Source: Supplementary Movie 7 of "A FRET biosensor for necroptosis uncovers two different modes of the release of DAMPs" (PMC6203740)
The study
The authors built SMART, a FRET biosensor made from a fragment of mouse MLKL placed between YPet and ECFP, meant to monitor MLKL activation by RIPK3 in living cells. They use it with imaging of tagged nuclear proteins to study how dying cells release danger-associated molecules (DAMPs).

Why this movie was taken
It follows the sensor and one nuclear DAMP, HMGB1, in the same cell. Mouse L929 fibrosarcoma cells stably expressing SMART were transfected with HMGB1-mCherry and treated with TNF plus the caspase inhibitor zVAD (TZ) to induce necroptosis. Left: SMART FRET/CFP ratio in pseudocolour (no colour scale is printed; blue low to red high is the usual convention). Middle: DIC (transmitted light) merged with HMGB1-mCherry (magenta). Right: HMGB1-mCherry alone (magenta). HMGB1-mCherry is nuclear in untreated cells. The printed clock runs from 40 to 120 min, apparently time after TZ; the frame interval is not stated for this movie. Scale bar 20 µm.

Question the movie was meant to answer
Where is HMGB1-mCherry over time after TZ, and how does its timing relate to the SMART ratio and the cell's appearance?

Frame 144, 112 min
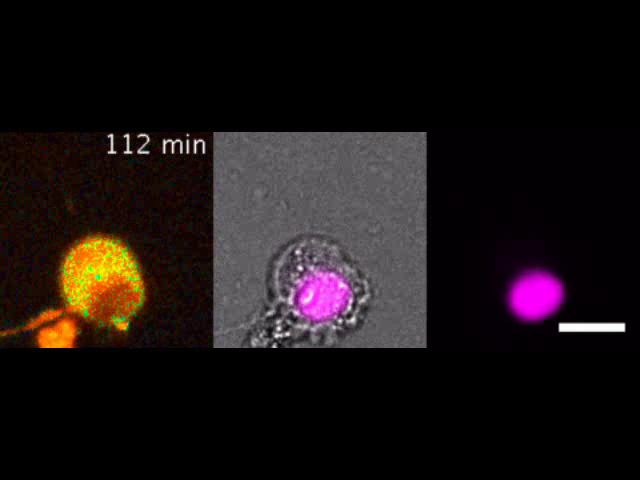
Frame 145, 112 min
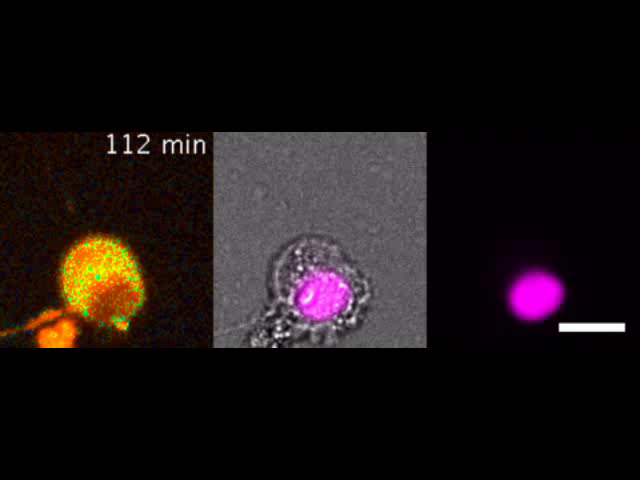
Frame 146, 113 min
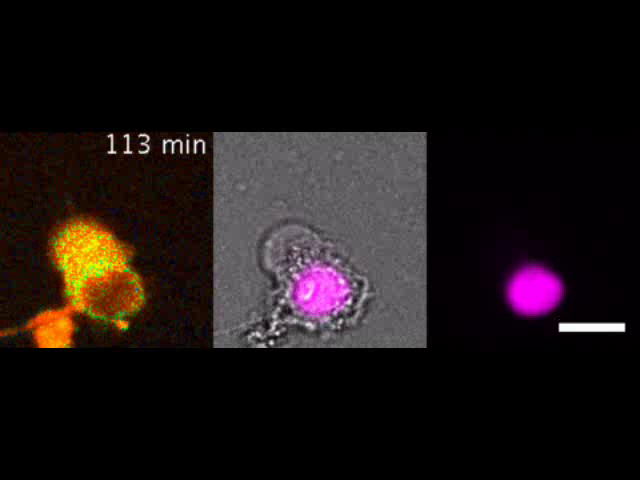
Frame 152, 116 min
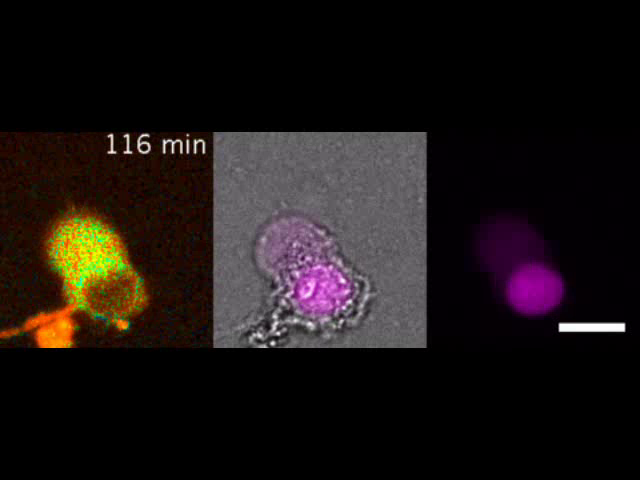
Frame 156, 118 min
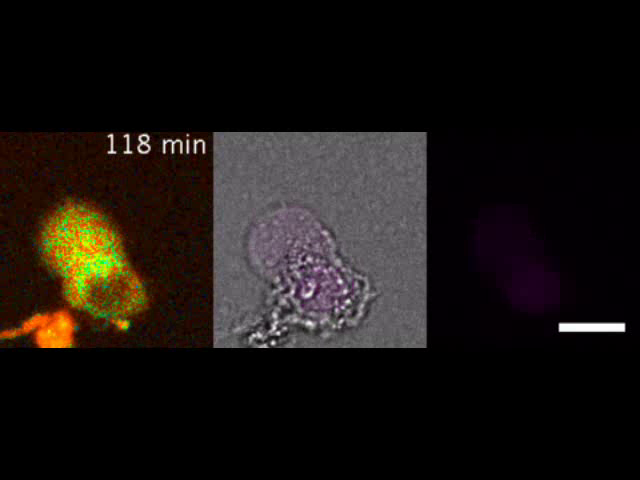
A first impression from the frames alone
The SMART ratio falls just before HMGB1 leaves the nucleus. Seen: the ratio stays high at 113 min, just after ballooning. By 115 min it is lower through the waist and lower flank, while HMGB1-mCherry is still compact in the nucleus; HMGB1 exit is seen at 116 min. The order is ballooning, ratio fall, nuclear exit, each within a minute or two. Inference: the fall may mark ion or pH equilibration through early openings too small for protein, because YPet and ECFP differ in their sensitivity to the ionic environment. The downturn would then be a more immediate warning of protein release than the earlier rise, which precedes release by about an hour.

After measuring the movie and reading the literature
Necroptosis sensor signal dips as nucleus starts leaking
In one dying mouse cell the sensor's signal drops slightly in the same one-minute image in which a nuclear danger protein first begins to leave, and in the only other cell that could be compared the order looks reversed, so the dip is not shown to be a warning.

Said first: the tests that would decide the cause could not be run. There are no raw donor or acceptor images, no pH, ion or small-dye reporter, and no sampling finer than about one minute. The one possible repeat came out against the proposed order.

The movie follows one L929 cell through necroptosis with a sensor of MLKL activation and a tagged nuclear protein, HMGB1. The first reader proposed that the ratio drops after ballooning but before HMGB1 leaves the nucleus, marking small openings.

A drop is seen in this one cell. Cytoplasmic hue held at 43.0 (SD 2.2, 17 time points) through ballooning, then moved to 52.8 at 115 min and 63.5 at 117 min, towards lower ratio, with partial recovery afterwards. A bright neighbouring body did not change, the shift survives comparison at equal brightness, and the rising background is orange, which would push the other way. It covers the whole cytoplasm rather than the waist. It is small, roughly 0.04 to 0.09 against a rise of about 0.6, if the colour scale is linear. The authors' plot ends at about 115 min at the plateau, so it does not confirm the fall.

The order is not established. In the unsaturated part of the nucleus, HMGB1 had held at 209-213 and was 196 at 115 min, the same time point as the ratio drop. A lead of less than a minute remains possible, because HMGB1 had lost only 3-6% by then and had not yet risen in the bleb.

Of two cells with both signals, one shows this near-coincidence and one looks reversed. In Movie 8 the peak HMGB1 signal fell to about a third between 106 and 120 min while the ratio was climbing; the ratio fell only after about 124 min. That case has limits: clipped colours, and a surrounding halo that did not brighten, so rounding may contribute. Its ratio fall precedes extracellular release, but the plotted trace is noisy and rebounds.

The source paper plots late declines in Figs 3a and 9b without comment in the passages read, and reports that CCCP lowers the ratio before membrane staining. The nearest paper, by the sensor's developers, states that the ratio abruptly declines in necroptotic macrophages and suggests sensor release. Only the one-minute timing in one cell is left as new.

I read this as a known terminal decline around membrane failure, of untested cause. An early warning of protein release is not supported.

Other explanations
1. Ion or pH change through small openings, acting on YPet more than ECFP (about 20%; it could coexist with the best explanation). For: cytoplasm-wide shift before HMGB1 appears in the bleb; ratio falls before SYTOX under CCCP and eventually falls in LPS/nigericin-treated macrophages. Against: untested here; the neighbouring orange body, which looks dead, keeps a high ratio.
2. Cleavage or relaxation of the active sensor (about 10%). Untested; pseudocolour cannot separate it from rival 1.
3. Display, noise or background artefact (about 8%). For: clipped colour, widening hue spread, dimming, partial recovery, and no fall below plateau in the authors' truncated plot. Against: stable neighbour, matched-brightness shift, wrong direction of background, no response to ballooning.
4. A general early-warning downturn before nuclear release (about 2%). For: a sub-minute lead is not excluded in 1 cell. Against: 0 of 1 other testable cell, and same-time-point onset here.

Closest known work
Nearest: PMC9722793 (opened, passages): same sensor, transgenic macrophages; ratio rises 'and then it abruptly declined', with sensor release through the ruptured membrane suggested. Same: terminal fall around lysis. Differs: the passages read do not align the fall with nuclear HMGB1. Left as new: only the 1-min timing in one cell. PMC6203740 (source, opened): late declines plotted in Figs 3a and 9b without comment in the passages read. PMC6551708 (opened, passages): those passages mention only the increase. PMC4783657 and PMC5607329 (search listings only): YFP sensitivity to pH or ions, background for rival 1.

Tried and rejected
Dimming or dilution alone: rejected by matched-brightness bins and no hue change at ballooning. Background contamination: wrong direction. Global colour drift: neighbour constant. Waist or flank effect: upper cytoplasm shifts equally. Movie 1 as a repeat: clipped. Movie 8 as a repeat: order looks reversed, with caveats. Not runnable: raw CFP/YPet traces, background-corrected ratio, reporters, finer sampling. Movies 2, 3, 9 and 10 not opened (2 and 3 are non-necroptotic conditions; 9 and 10 show no sensor by caption).

